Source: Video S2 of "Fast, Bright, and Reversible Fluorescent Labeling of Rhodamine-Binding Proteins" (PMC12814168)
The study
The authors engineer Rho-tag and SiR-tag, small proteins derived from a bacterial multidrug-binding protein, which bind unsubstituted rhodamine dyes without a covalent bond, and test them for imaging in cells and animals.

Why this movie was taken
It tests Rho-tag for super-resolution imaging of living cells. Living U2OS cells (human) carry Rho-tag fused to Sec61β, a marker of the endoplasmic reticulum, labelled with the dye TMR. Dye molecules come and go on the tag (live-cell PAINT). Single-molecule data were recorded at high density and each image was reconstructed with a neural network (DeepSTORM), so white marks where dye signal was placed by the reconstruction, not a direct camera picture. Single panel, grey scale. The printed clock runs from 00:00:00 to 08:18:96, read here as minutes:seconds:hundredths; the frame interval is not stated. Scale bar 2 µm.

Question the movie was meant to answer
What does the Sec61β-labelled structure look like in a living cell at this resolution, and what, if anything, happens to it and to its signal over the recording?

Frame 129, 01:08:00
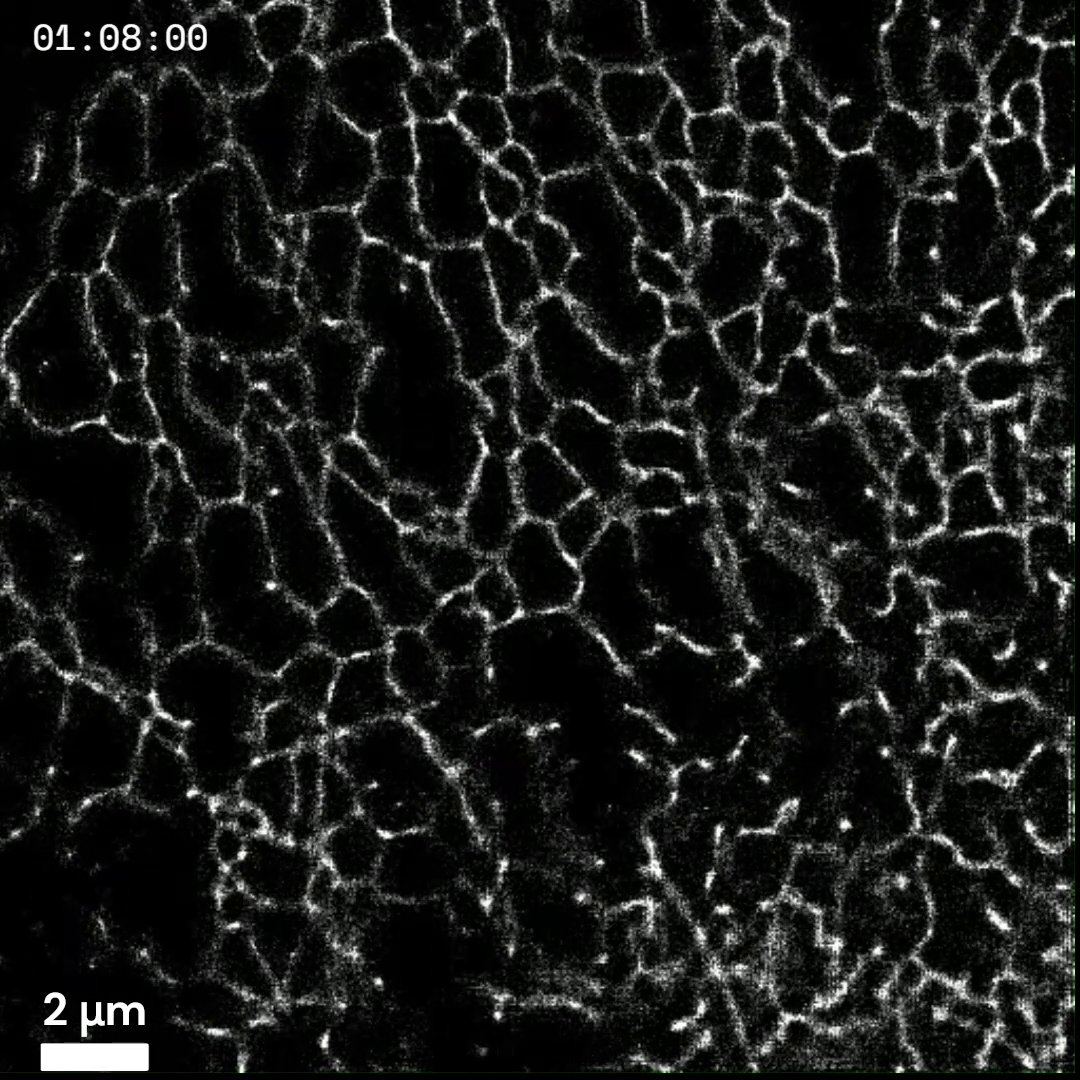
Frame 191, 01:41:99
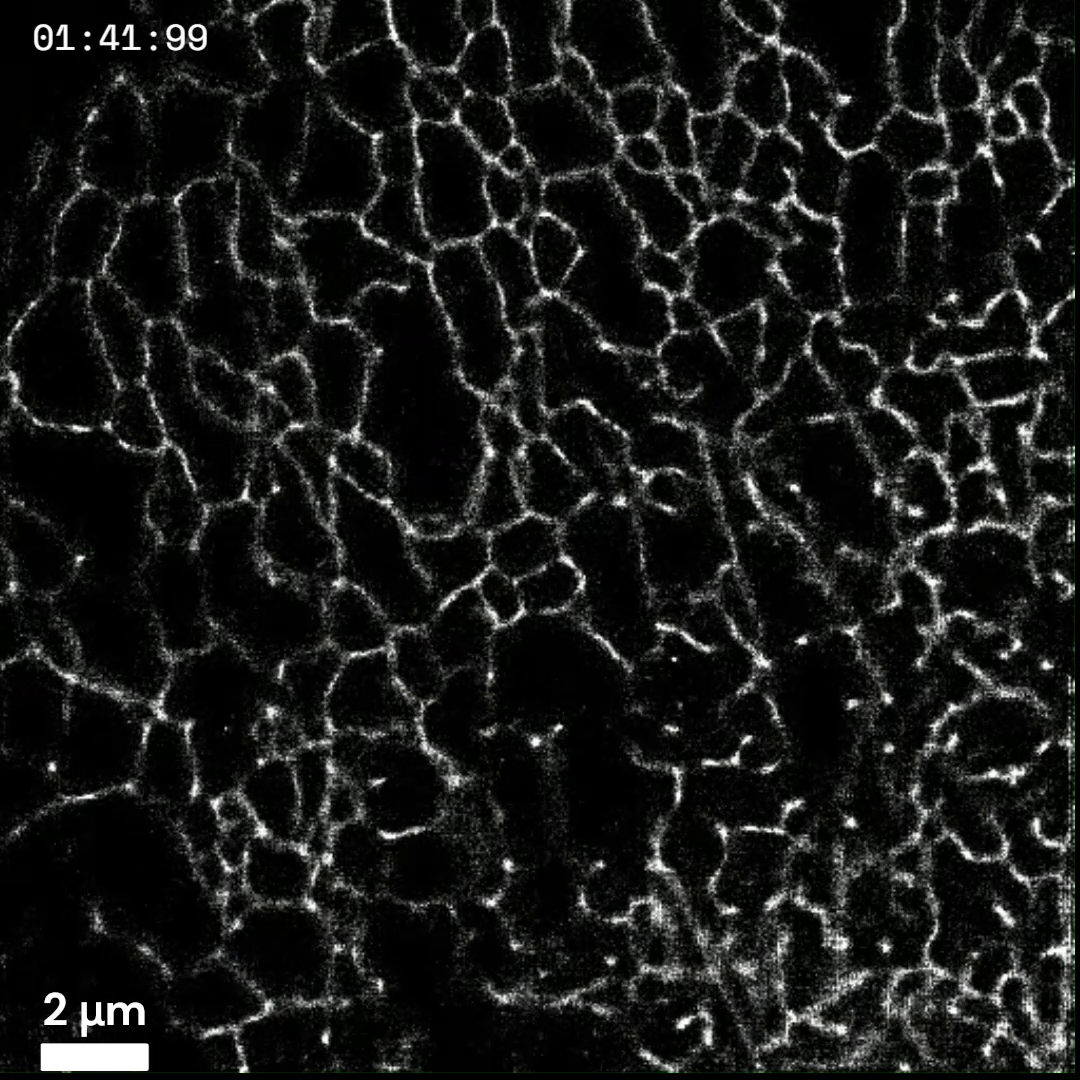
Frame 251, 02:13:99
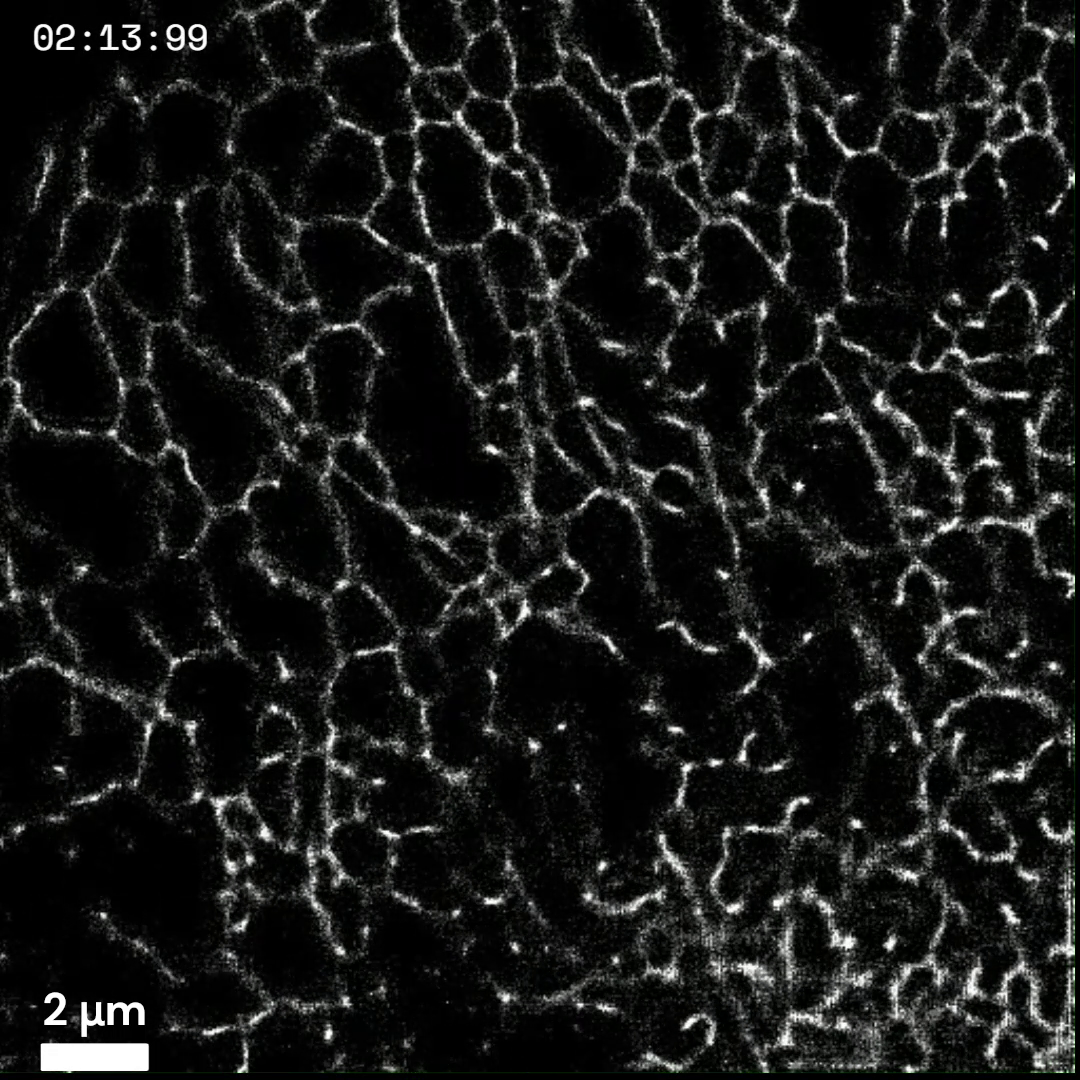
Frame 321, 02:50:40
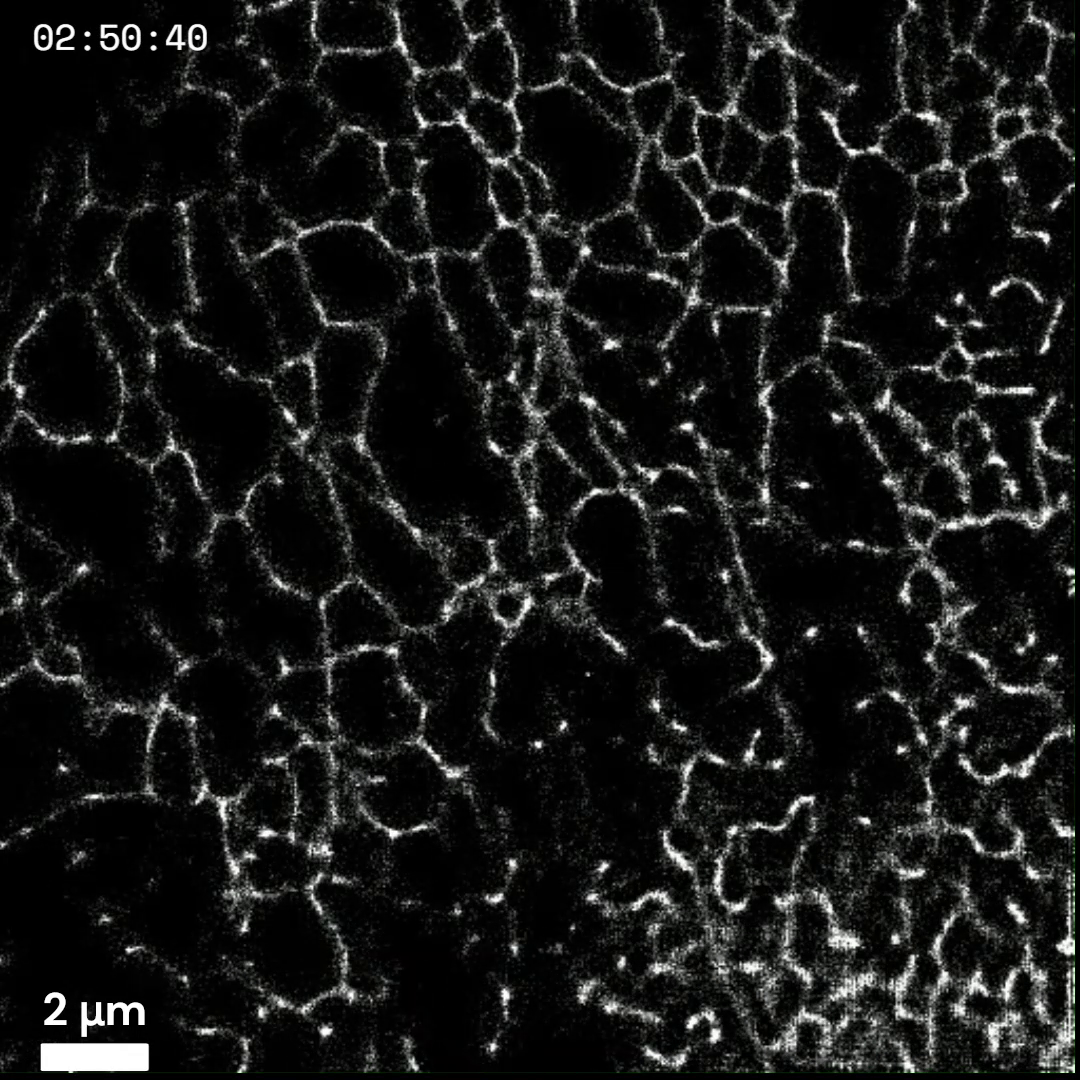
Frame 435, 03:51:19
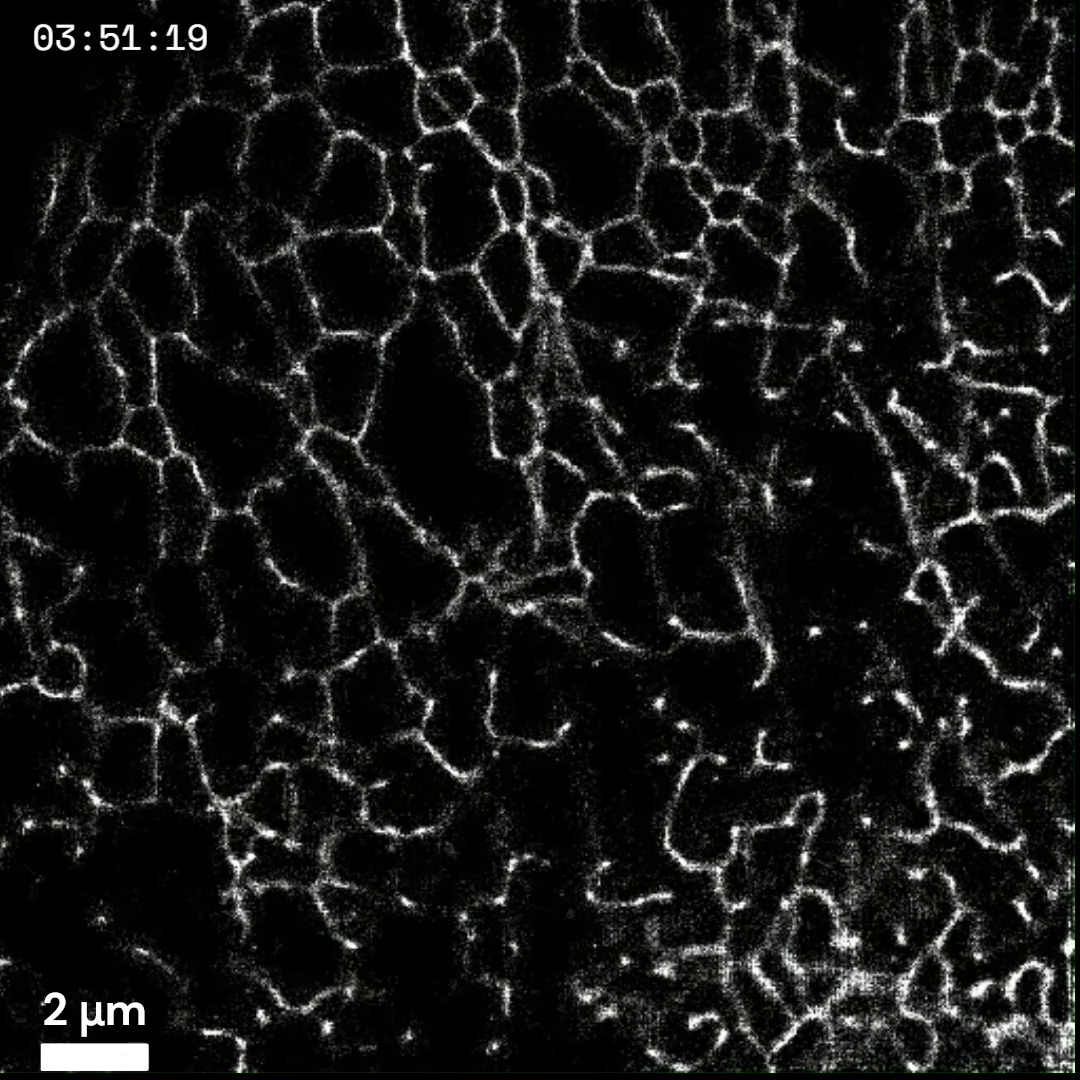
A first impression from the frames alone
ER loss has two modes: polygons first coarsen while connected, then walls vanish and leave points in place. Seen: from about 68 to 300 s the flatter web mostly loses tubules through polygon merging, so mesh size grows but the remaining walls stay continuous and end in junctions. After about 357 s, walls disappear between sites that stay put, and rows of points replace lines. Known: junction sliding, ring closure and too little new growth coarsen an ER network without breaking it. Inference: the second mode needs something else, such as scission, failed fusion, walls leaving the imaged plane or a detection threshold. One gradual cause, such as fewer new tubules, would explain the coarsening but not the fixed points. The switch in topology may show when a second process, perhaps light damage, begins.

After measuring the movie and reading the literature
Imaged ER web coarsens, then breaks into dots
In the one living cell filmed, the thin endoplasmic reticulum web loses meshes but stays joined for about five minutes of intense laser imaging and then comes to look like separate blobs; light damage is the likeliest cause, but it was not tested.

Tests that would settle the cause, such as a dose series, an unlit control, a second ER marker or more cells, do not exist in these files. What follows rests on one cell.

The endoplasmic reticulum in the flat part of this U2OS cell is a polygonal web at the start and largely separate blobs eight minutes later. For about five minutes it loses loops (30 to 10-16) and its pores widen, while the number of pieces rises only from 7 to 11-14. Then pieces multiply to about 50. The bend appears at all four absolute thresholds, at 215-315 s depending on threshold; wall length bends at 310-325 s at all four. Relative thresholds did not show it. Three of five regions fragment; lower right and mid right do not clearly, although lower right also coarsens.

The dots are not the old junctions left behind. Of 42 late dots, 14-19 lie on the earlier web, near chance, without enrichment at junctions. Staying in place is only partly true: 26 of 225 tracks persist for five independent windows or more, against 1 in the null. Late dots hold two to three times the signal of fragments made by thinning early frames, so uniform fading alone does not explain them, but a few early dots were also bright.

Two stages do not prove two mechanisms. Random edge deletion on the early web also loses loops first, and the observed component count leaves its 5-95% range in only one of seven loop bins. The case for a second process rests on the speed-up after 300 s and on the bright dots.

Light is the likeliest driver. The Methods give 8.83 kW/cm2 at 561 nm for 500 s. Elsewhere, about 5 kW/cm2 or more at 558 nm for 225 s destroyed microtubules or killed cells. Too little new growth lets a web under tension coarsen, and loss of atlastin activity breaks the U2OS ER into vesicles. Applying these here is inference. Walls leaving the lit plane remain possible: structures in the flat web broaden late while lower right's do not.

The paper uses the movie to show ER movement; Figure S15 shows images to 80 s and localisations to 300 s, and the passages read do not mention break-up. ER fragmentation and light damage are both known. What is left is one super-resolved example of a web coarsening and then breaking, useful mainly as a warning for high-intensity live PAINT.

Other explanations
1. ONE process, plain edge loss: a mesh loses loops first and falls apart later. Random edge deletion on three early skeletons, 24 runs: at 18-23 loops observed 7.7 components, simulated median 8; at 12-17, 12.2 against 9 (7-14); at 8-11, 14 against 12 (8-17); at 4-7, 20 against 16 (11-24); at 2-3, 44 against 25 (16-39); at 0-1, 40 against 36 (26-44). Observed exceeds the simulated 5-95% range in 1 of 7 bins. The topology therefore does not require a second process. Speed-up in time and dot brightness remain as arguments for one. About 40% that one process suffices.
2. Uniform signal loss crossing a threshold. Thinning early frames to 0.78 (about the measured loss) gives 8.5-15 components for bases up to 282 s (23 for a 320-s base), not 47. Thinning to 0.4 does reproduce components and loops, but dots stay at median 5.6-6.6k against 15k, and wall-pixel median holds at 33-36. Against this test: per-frame normalisation and a noise filter were used in the group's earlier pipeline and may apply here. About 10% as sole cause.
3. Walls leaving the thin lit plane, or edge lift. Flat-web autocorrelation width rises 6.5 -> 8.1 px while lower right does not, which favours this. Not excluded, about 25%.
4. Motion blur in the 10-s window: haze rises only 1.4 -> 1.75, 10.7-s correlation 0.87 -> 0.91. About 5%.
5. Drift or splice: 0.45 µm net, nearly all before 304 s; no cut seen in alternate frames. Rejected.

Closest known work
Nearest: PMC4611486 (passages read): light damage under localisation microscopy, including TMR-labelled U2OS and 558 nm. Same kind of insult; it scored survival, microtubules and actin, not ER. Left as new: the ER's course under such light.
PMC5021524 (passages read): U2OS ER and a preformed Xenopus network break into small vesicles when atlastin is inhibited; similar end state, different cause.
PMC11494354 (passages read): coarsening by tension against new growth, COS7 and U2OS; rupture not seen in its data.
PMC6876568 (passages read): reticulon-driven fission and puncta in COS-7.
PMC2668765 (passages read): neuronal ER fission into largely stationary vesicles after NMDA receptor activation.
PMC10480660 (passages read): same imaging approach on luminal CalR-KDEL, 647 nm at 0.32 kW/cm2, 12.5 min, constant localisations; its video was not seen, so it is not a tested control.
PMC11935122 (passages read): long low-dose ER STED; no fragmentation in passages read.
PMC5853125 (reconstituted ER network): not in the open collection, a check.

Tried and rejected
Relative thresholds cut walls from frame 1 and showed no comparable two-regime bend; judged insensitive, but this went against the reading. Mean enclosed-polygon area did not rise, because polygons leak to the border; pore distance used instead. Growth of signal at late dot sites (5.3k -> 17k) is discounted: blobs picked at other times trace back to dimmer sites too (11.3k from 3.7k at frame 301). The few early dots (about 3-10) are sometimes bright, 9-12k, so late dots are clearly brighter only than fragments of thinned frames. Dots were selected as isolated objects in one late frame, which may bias them away from the old web. Beading along walls rises only slightly (CV 0.42 -> 0.52), too weak to show pearling. Intensity is not absolute if frames were normalised. Ten literature searches found no paper on light-induced ER break-up of this form.

